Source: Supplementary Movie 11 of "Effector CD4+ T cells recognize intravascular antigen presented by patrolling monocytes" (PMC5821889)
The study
The authors use intravital multiphoton microscopy of the kidney in anaesthetised mice to study how immune cells behave inside glomerular capillaries. In their model, an ovalbumin peptide is linked to the antibody 8D1, which binds the glomerular basement membrane (8D1/pOVA), and is injected with activated OT-II CD4+ T cells specific for that peptide.

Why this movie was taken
It belongs to experiments on neutrophils 24 h after OT-II cells and 8D1/pOVA. Green is anti-Gr-1 (neutrophils); red is dihydroethidium (DHE), a dye sensitive to reactive oxygen species; grey is Qtracker-655 (blood vessels). Left panel: Gr-1 and DHE with vessels; right panel: DHE with vessels, same field. An arrow marks a cell to follow. A title card comes first. Scale bar 15 µm; the printed clock reaches about 29.5 min (read as min:s). Stacks were usually taken every 30 s. Mice in this experiment also received control or clodronate liposomes; the movie does not say which.

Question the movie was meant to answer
What do neutrophils in the glomerulus do over time, and do they show DHE signal?

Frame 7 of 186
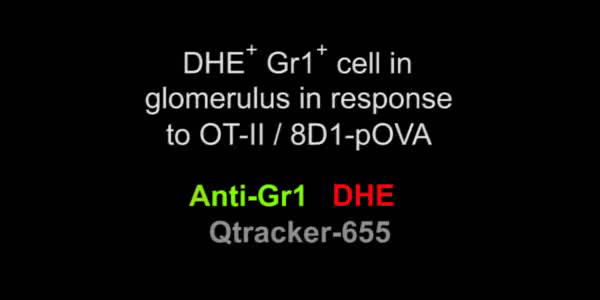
The glomerulus is a tuft of capillaries whose fenestrated endothelium, basement membrane and podocytes filter plasma. Its capillaries also carry leukocytes: in earlier intravital work, neutrophils paused or crawled there even in healthy mice, and inflammation lengthened their stay and raised their oxidant production. Here the 8D1 antibody plants the ovalbumin peptide on the basement membrane. Activated OT-II CD4+ T cells should recognise that peptide only when an MHC class II-bearing cell presents it, probably an intravascular monocyte, and their cytokines could then recruit and activate neutrophils.

The experiment asks, 24 h on, whether neutrophils stay in these capillaries and generate reactive oxygen species, which can injure endothelium and the filter. Anti-Gr-1 labels neutrophils, although it can also bind Ly6C on some monocytes. Cellular oxidants convert DHE to products that fluoresce when bound to DNA, so its signal should concentrate in the nucleus and report accumulated oxidation rather than a momentary burst. Qtracker-655 fills the plasma and outlines the lumens.

This frame is only the title card, so it shows no tissue and the state of the glomerulus is still unknown. The card announces a DHE-positive Gr-1-positive cell, a claim the coming frames must support.

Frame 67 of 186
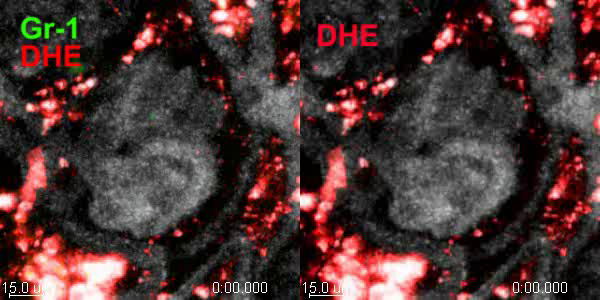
The glomerulus is perfused and, as recording starts (clock 0:00), this optical section shows no clear neutrophil held in it. Qtracker-bearing plasma fills the capillary tuft, so its loops are open to blood. The dark rim around it is probably mostly Bowman's space, which receives filtrate and excludes the large vascular tracer. The only Gr-1 signal in the tuft is a speck far smaller than a neutrophil, too little to call a cell. Neutrophils may be passing between stacks or lie at another depth.

The tuft is also almost free of DHE signal, so an oxidant-producing leukocyte arriving there should stand out. The surrounding tubules are bright, but their signal is granular and clumped rather than nuclear. It probably includes lysosomal autofluorescence, well known in proximal tubule cells, perhaps with some true dye oxidation. Tubular brightness therefore cannot be read as inflammation; the useful test is DHE signal within a Gr-1-positive cell inside the capillaries.

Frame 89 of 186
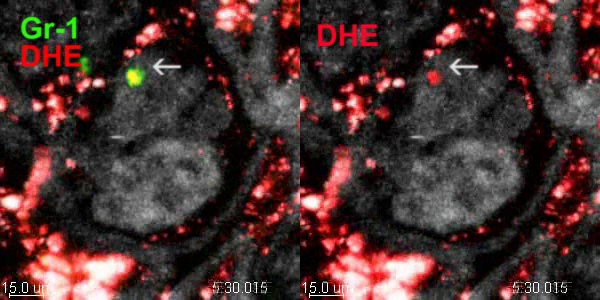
A neutrophil has been retained at the edge of the capillary tuft and crawls in bursts rather than flowing through. Its Gr-1 signal grows from a speck at 0:30 to a full cell by 2:00, so it is probably rising into the optical section. It lingers with a dim tail until about 4:00, then slides roughly 5 µm along the rim in a minute and steps about 7 µm inward by 5:30, rounding up. This suggests actin-driven movement on endothelium; in inflamed glomeruli neutrophil retention depends mainly on the β2 integrin Mac-1 (PMC10909409), which is not imaged here.

As the cell appears, Qtracker signal in the capillary loops beside it about doubles from 0:30 to 2:00, then drops back within 30 s, while the lower lobe does not change. More plasma, and probably fewer red cells, filled those loops briefly. The neutrophil may have disturbed their flow, but the timing alone cannot show this.

DHE signal is faint at 1:00 and forms a compact spot within the Gr-1 outline. It rises together with Gr-1 and keeps a nearly fixed ratio to it from 2:30, so entry into focus explains the brightening better than an oxidative burst. A dimmer Gr-1-positive object outside the tuft shows little DHE, which argues weakly against simple bleed-through.

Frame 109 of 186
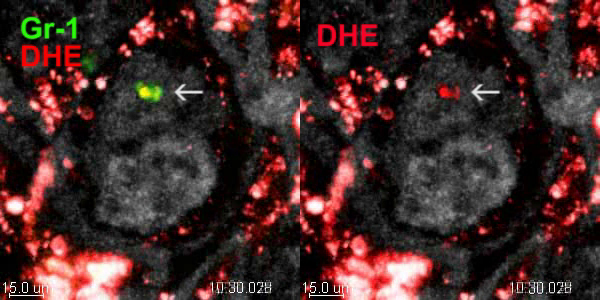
The neutrophil stays in the glomerulus and crawls from the edge of the tuft into its upper capillary lobe. It covers roughly 10 µm in 5 min relative to the surrounding tissue, about 2 µm/min, so it is neither carried by flow nor lodged as a passive plug. The Gr-1 outline bulges toward the tuft interior by 7:00, lengthens to about 14 µm at 8:00, shortens to about 11 µm at 9:00 and lengthens again by 10:30. Such cycles suggest actin-driven protrusion at the front and myosin-driven retraction at the rear, probably on endothelium inside a capillary.

DHE signal travels with the cell, which rules out a fixed autofluorescent granule. The spot splits into two or more lobes from about 8:00, with the brighter one toward the rear. A segmented nucleus carrying oxidised dye would look like this. Two overlapping cells are possible, but the later compaction favours one. DHE shows no clear further rise relative to Gr-1, so the cell remains DHE-positive without evidence of a new oxidative burst.

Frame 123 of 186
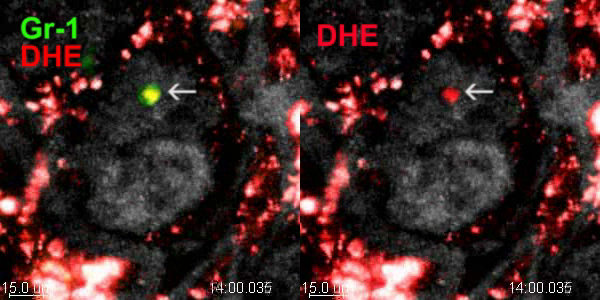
The neutrophil stops travelling but stays active: it holds its place in the upper capillary lobe while repeatedly changing shape. From 10:30 to 14:00 its small shifts largely match those of the whole tuft, so it gains almost no ground. It is elongated and lobed at 11:00, compact at 11:30, trails a short tail at 13:30 and is round by 14:00. The tail's withdrawal suggests myosin-driven retraction at the rear. Adhesion probably still holds the cell, since blood flow does not remove it; a tight fit in a narrow capillary could contribute.

DHE signal remains inside the Gr-1 outline. It dims as separate lobes at 11:00–11:30, then recovers into one compact spot with a Gr-1 rim at 14:00, as expected if nuclear lobes gather when the cell rounds up. Oxidised dye bound to DNA should not vanish and return within minutes, so the dip more likely reflects lobes leaving the optical plane than oxidant production switching off and on.

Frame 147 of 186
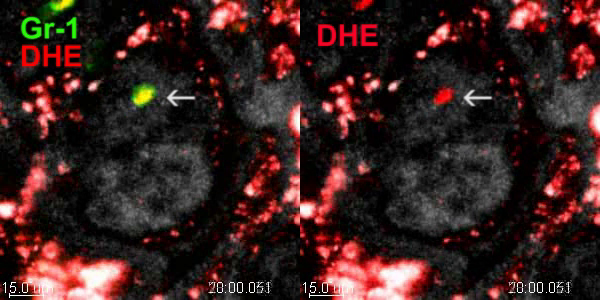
The neutrophil is now arrested in the glomerulus, lingering with little travel. It makes one excursion of about 4 µm near 16:00 and then returns, ending by 20:00 within 1 µm of where it was at 14:00. Its stay reaches at least 19 min, far beyond the mean of about 3.5 min reported for neutrophils in untreated mice (PMC10909409), although one cell is not a population. It remains active: it puts out a short Gr-1-positive extension by 16:00, rounds up by 17:00 and stretches obliquely by 20:00. It may be probing the endothelium while integrins hold it.

DHE signal rises from about 16:00 and stays roughly a third higher. Gr-1 in the same cell rises by about a fifth, so more of the cell probably lies in the optical section. Some further oxidation is possible but cannot be separated from this.

By 20:00 a second bright Gr-1-positive, DHE-positive cell enters view outside the tuft, probably in a peritubular vessel. DHE positivity is therefore not confined to this glomerulus and may be acquired elsewhere. Bleed-through alone is still an unlikely source: where Gr-1 is equally bright, the DHE-poor object seen earlier outside the tuft carried only about half the DHE of the marked cell.

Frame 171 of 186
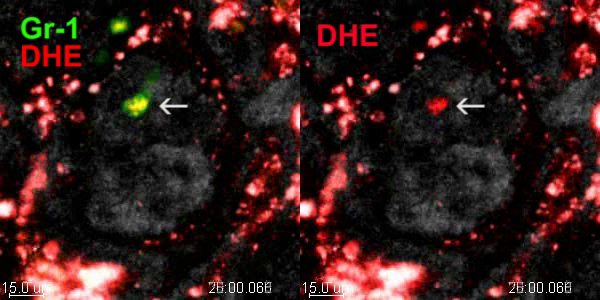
The neutrophil ends its pause with a short step, so the arrest was reversible. It lingers in the upper capillary lobe until about 24:30, rounding up at 24:00. By 26:00 it has moved roughly 4 µm relative to the surrounding tissue, and its stay in the tuft now spans at least 25 min. Renewed actin-driven protrusion, with some adhesions being released, probably drives this.

At 26:00 a dim Gr-1-positive strand without clear DHE extends from the side opposite its travel. It may be a stretched uropod, with the nucleus kept in the cell body. However, it reaches well beyond the cell's 24:00 position, so a fresh process or a second neutrophil partly out of focus is also possible.

DHE stays within the cell, lobed at times, without a further rise. Outside the tuft, the DHE-positive cell at the field edge leaves view by 23:00. A different Gr-1-positive cell appears nearer the tuft at 22:30, almost without DHE, and crawls about 10 µm from 24:00 to 26:00. Its DHE appears mainly at 24:30, together with a rise in Gr-1, probably as its nucleus enters the optical section. Such joint brightening does not show new oxidant production.

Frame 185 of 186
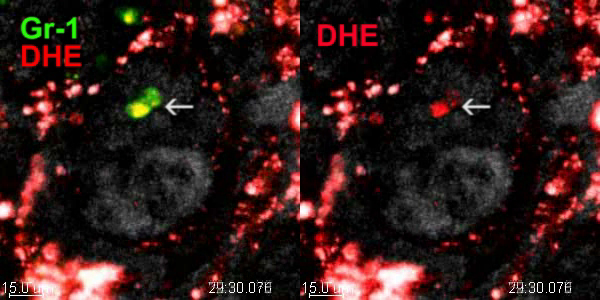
The neutrophil remains in the glomerulus to the end, so its observed stay is at least 28.5 min. Its DHE-positive body moves only 1–2 µm relative to nearby tubules, so it has settled again after its short step.

The dim Gr-1-positive strand persists, then brightens and draws close to the body by 29:00, forming a second lobe by 29:30 that carries weak DHE signal; the pair spans about 17 µm. The body keeps its own Gr-1 and DHE while this lobe brightens, so it is not visibly giving up material to it. A second neutrophil, or an out-of-focus part of the same cell, may therefore be entering the optical section. A fainter Gr-1-positive patch on the opposite side of the body from 27:30 to 29:00 leaves the one-cell reading open. Where Gr-1 is equally bright, the second lobe has about half the DHE of the body, so DHE is not simply Gr-1 bleed-through.

The Gr-1-positive, DHE-positive cell outside the tuft shifts about 6–7 µm with both signals, so it too is probably crawling. The movie therefore shows prolonged retention of a DHE-positive neutrophil, but not where its oxidants arose or whether they harmed the filter.

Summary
The glomerular capillaries filter plasma and also hold leukocytes against blood flow. In this model, OT-II cells probably recognise the planted peptide on MHC class II-bearing cells and help activate neutrophils, but no T cell or presenting cell is labelled here. At 0:00 the tuft is perfused and no neutrophil is clear in the section. By 1:00 a Gr-1-positive cell is at the tuft's edge, with a compact DHE spot by 5:30. It slides along the rim, steps inward and crawls about 10 µm into the upper capillary lobe by about 10:30, stretching and rounding as it goes. It then travels little until about 24:30 while still changing shape. Adhesion to endothelium probably holds it. It makes a short step of about 4 µm by 26:00 and is still present at 29:30, paired with a second Gr-1-positive lobe. DHE stays with the cell. It brightens early and again from about 16:00, both times alongside Gr-1, as expected if more of a nucleus carrying oxidised dye enters the section. Outside the tuft, two other Gr-1-positive cells also carry DHE.

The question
The movie answers partly. The marked neutrophil crawls, lingers and is retained for at least 28.5 min, as frames 89, 123, 147 and 185 show. Neutrophils in untreated mice stayed about 3.5 min on average in another study (PMC10909409). It carries DHE signal within its Gr-1 outline in all four frames, and the signal moves with it, so a fixed autofluorescent granule is excluded. Equally bright Gr-1 elsewhere carries about half as much DHE, so bleed-through alone is unlikely, though some cannot be excluded. This supports accumulated oxidation in the cell, but not when or where it occurred. One cell, with no untreated comparison and unknown liposome treatment, cannot show that the response to OT-II/8D1-pOVA prolonged retention or raised oxidant production, or that it caused injury.

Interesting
First, the neutrophil ends as a two-lobed body about 17 µm long, whose second lobe has weak DHE (29:30). The first body keeps its signal while this lobe brightens, so a second neutrophil in contact, which might mean local recruitment, is plausible; one stretched cell partly out of focus also fits. I am unsure; sparse membrane and nuclear labelling with full z-stacks would decide.

Second, two Gr-1-positive cells outside the tuft are also DHE-positive, one at the field edge from 20:00 until it leaves by 23:00, another from about 24:00 to 29:30. Neutrophils may therefore be oxidised before reaching the glomerulus, or in other vessels. The signal is fairly clear, its origin is not. DHE in blood neutrophils, measured by flow cytometry with NADPH oxidase-deficient controls, would test this.

Third, Qtracker signal in the loops beside the arriving neutrophil about doubles from 0:30 to 2:00, then returns within 30 s, while the lower lobe does not change. The cell may briefly have hindered red-cell entry, leaving plasma-rich loops. A change in vessel calibre, or a focal shift limited to those loops, is also possible. Confidence in the event is high, in its cause low; line-scan red-cell velocity would test it. The later fading of Qtracker occurs in both lobes and in a peritubular vessel, so tracer loss, bleaching or depth explains it better than obstruction by this cell.

